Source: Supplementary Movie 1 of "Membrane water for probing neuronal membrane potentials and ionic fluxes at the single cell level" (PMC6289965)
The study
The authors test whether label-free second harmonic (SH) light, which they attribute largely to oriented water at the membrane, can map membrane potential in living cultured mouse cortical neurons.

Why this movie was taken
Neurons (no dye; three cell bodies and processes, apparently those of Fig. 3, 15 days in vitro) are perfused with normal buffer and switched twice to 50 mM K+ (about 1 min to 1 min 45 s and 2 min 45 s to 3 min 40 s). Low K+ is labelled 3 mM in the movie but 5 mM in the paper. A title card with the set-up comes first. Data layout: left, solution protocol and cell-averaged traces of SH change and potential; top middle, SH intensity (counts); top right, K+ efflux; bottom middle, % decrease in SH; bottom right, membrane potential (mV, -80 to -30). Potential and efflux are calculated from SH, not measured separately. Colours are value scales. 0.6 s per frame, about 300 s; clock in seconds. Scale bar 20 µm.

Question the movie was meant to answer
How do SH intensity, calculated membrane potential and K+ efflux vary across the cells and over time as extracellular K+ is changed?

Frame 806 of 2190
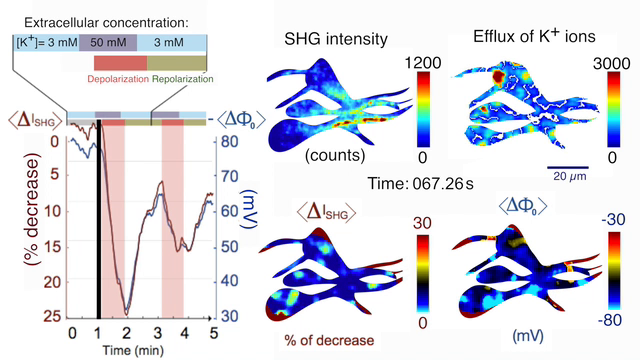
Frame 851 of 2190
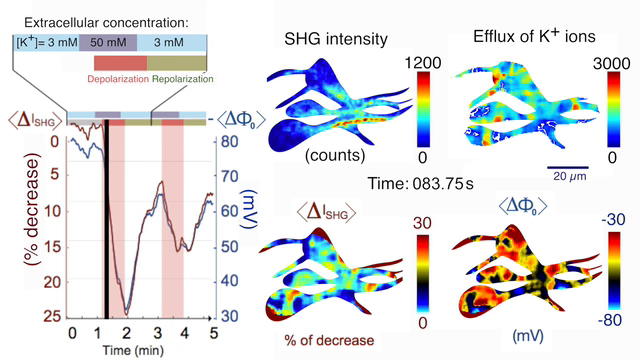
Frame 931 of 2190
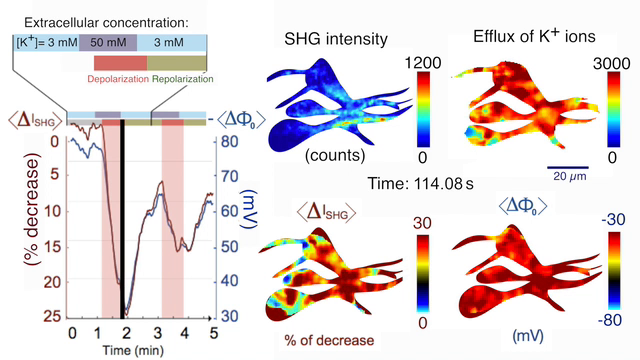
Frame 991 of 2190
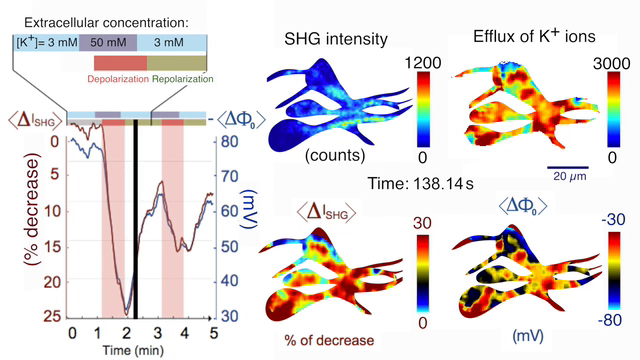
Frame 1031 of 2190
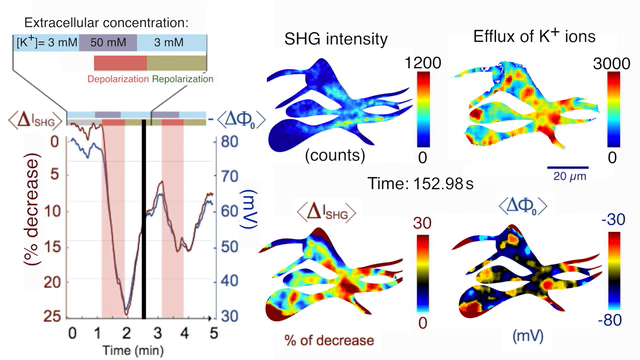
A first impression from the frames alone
Patchiness in calculated potential almost vanishes at peak depolarisation, then returns on washout. Frames: at 93 s the cells are a mosaic from about -65 to -30 mV; at 112-114 s nearly all membrane reads about -40 to -30 mV; by 132 s the mosaic is back. The scale ends at -30 mV, so clipping can hide excess depolarisation but not negative patches, and these are almost absent. Constant additive or fractional SH noise should leave some. The second challenge, averaging about -50 mV, stays a mosaic. Established: in 50 mM K+ the K+ equilibrium potential lies close to the potential of non-selective leaks, so conductance differences create little voltage difference. Inference: part of the patchiness may be tied to driving force or K+ exchange rather than noise. The SH loss map looks less uniform even allowing for its lag, so clipping or the conversion remains a strong rival.

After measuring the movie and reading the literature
Uniform voltage map is the calibration frame
In the one movie available, the patchy voltage map of three neurons turns uniform for a few seconds in high potassium, very probably because those frames were used to set every pixel to -33.3 mV, while the measured light-loss map stays patchy.

What could not be tested comes first. The paper does not state which frames were used for calibration, no raw counts are available and there is no second movie, so the cause below is inferred from one recording. The matching uniform frame expected in baseline is not seen.

Three cultured neurons are flooded with 50 mM K+, and a voltage map computed from second harmonic (SH) light goes from patchwork to nearly uniform and back. The first reader asked whether the cells become electrically more alike when the K+ driving force is nearly gone.

The visual observation is right. Spatial SD of calculated potential is 9.7 mV at 94 s, 1.1 at 109.5 s, 5.0 at 118 s and 10.4 at 132 s. The dip is present in 3 of 3 somata and the junction, and in 1 of 2 K+ challenges. Pixels that never clip show it too.

The biological reading is not supported. The uniform value is -33 mV in all four regions, the constant the paper assigns to 50 mM K+. The paper assumes a constant potential at steady state and solves a gain and an offset for each pixel so that averages of 10 frames read -75.4 and -33.3 mV. Such a map must become uniform at its own calibration frames. The uniformity also starts to dissolve at 112-118 s, while the median is still about -33 to -34.5 mV.

The less processed data do not become uniform. In 1402 pixels with unclipped SH loss, the lag-corrected spread is 16.0, 15.0 and 14.9% at 97, 109.5 and 121 s, while potential spread goes 20.0, 2.6 and 16.8 mV. Converting the loss map with one common gain gives no dip; a per-pixel gain gives 29.1, 3.6 and 21.2 mV. Collapse at a chosen anchor is arithmetic, but away from it the rebuild still matches the movie best for anchors at 109-112 s (dispersion-curve r 0.92, map rank correlation 0.63).

Against this: the intensity panel gave no spatial match, the 12 s lag between panels was fitted and is unexplained, the map match is only moderate, some late anchors gave clipped minima elsewhere, and loss spread halves in one soma. A modest true equalisation therefore remains possible but cannot be seen here, because uniformity was assumed.

The paper states the assumption but shows only frames near 85 and 147 s, away from the anchor, and reads the patches as channel heterogeneity. The finding is very probably a calibration artefact whose cause is printed in the paper. Its value is cautionary: uniformity near 109 s in this map is no evidence about the cells.

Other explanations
1. Biology: EK near the leak potential, so conductance differences matter less (first reader's reading). About 3% as the cause of the collapse. For: GHK physics is sound; loss spread dips slightly (16.6 to 12.7%) and halves in CB3 (1 of 4 regions). Against: unclipped loss pixels barely change (16.0 to 15.0%); uniformity lasts seconds and dissolves while the median is still -33 to -34.5 mV; its value is the imposed constant; a single-gain conversion shows no dip.
2. Display clipping at -30 mV: about 1%. Only 4.3% of pixels are clipped at the minimum; never-clipped pixels show the full dip. For it: clipping can create false uniformity. In the clipped rebuild, anchors at 150, 170 and 207 s gave a zero spread at the clipped peak rather than at the anchor.
3. Noise or the authors' temporal FFT and spatial median filters alone: about 1%. Filters act alike throughout and would not pick 109.5 s. Shot noise was not modelled.
4. Spliced or repeated frames: not supported; sampled frame differences are continuous.

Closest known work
Nearest: PMC6289965 (the source, opened). Same data; it states the calibration that explains the finding. Left as new: only the remark that the movie passes through the forced-uniform frame, a methodological caution rather than biology.
PMC9916766 (opened, passages): review of calibrating optical signals to known voltages, including K+/ionophore steps. Same principle; different probes; no pixelwise collapse in the passages read.
PMC13507475 (opened, passages): SH water against dye on lipid membranes; cites the neuron maps; no re-analysis of this movie in the passages read.
PMC11273352 (opened, passages): spatially varying transmembrane potential from SH water in lipid membranes; no K+ calibration of neurons in the passages read.
PMC9814626, PMC6814365, PMC12715753: search results only, not opened.
Six searches found no published critique; the search covers only titles and abstracts of open papers.

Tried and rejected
Clipping as sole cause: rejected with never-clipped pixels. Decoding the loss map with its displayed bar: rejected, wrong palette.
Results against my reading: (a) no baseline collapse in the movie, although a rebuild anchored at 60-72 s on the loss clock predicts one near 53.5 s, so that baseline window at least is wrong; an anchor before the displayed start is possible but unshown. (b) Intensity-panel rebuild has no spatial match (rho 0.01-0.06). (c) Map match from the loss panel is moderate (0.63; shifted-map null mean 0.02 but maximum 0.42). (d) In the clipped rebuild, 3 late anchors did not give their minimum at the anchor. (e) The 12 s lag between panels is unexplained, and was fitted. (f) One-gain spreads (46-50 mV) exceed the movie's, so they serve only for the shape over time. (g) CB3 loss spread halves near the peak. Not run: shot-noise prediction, because the panels are filtered, colour-coded video.

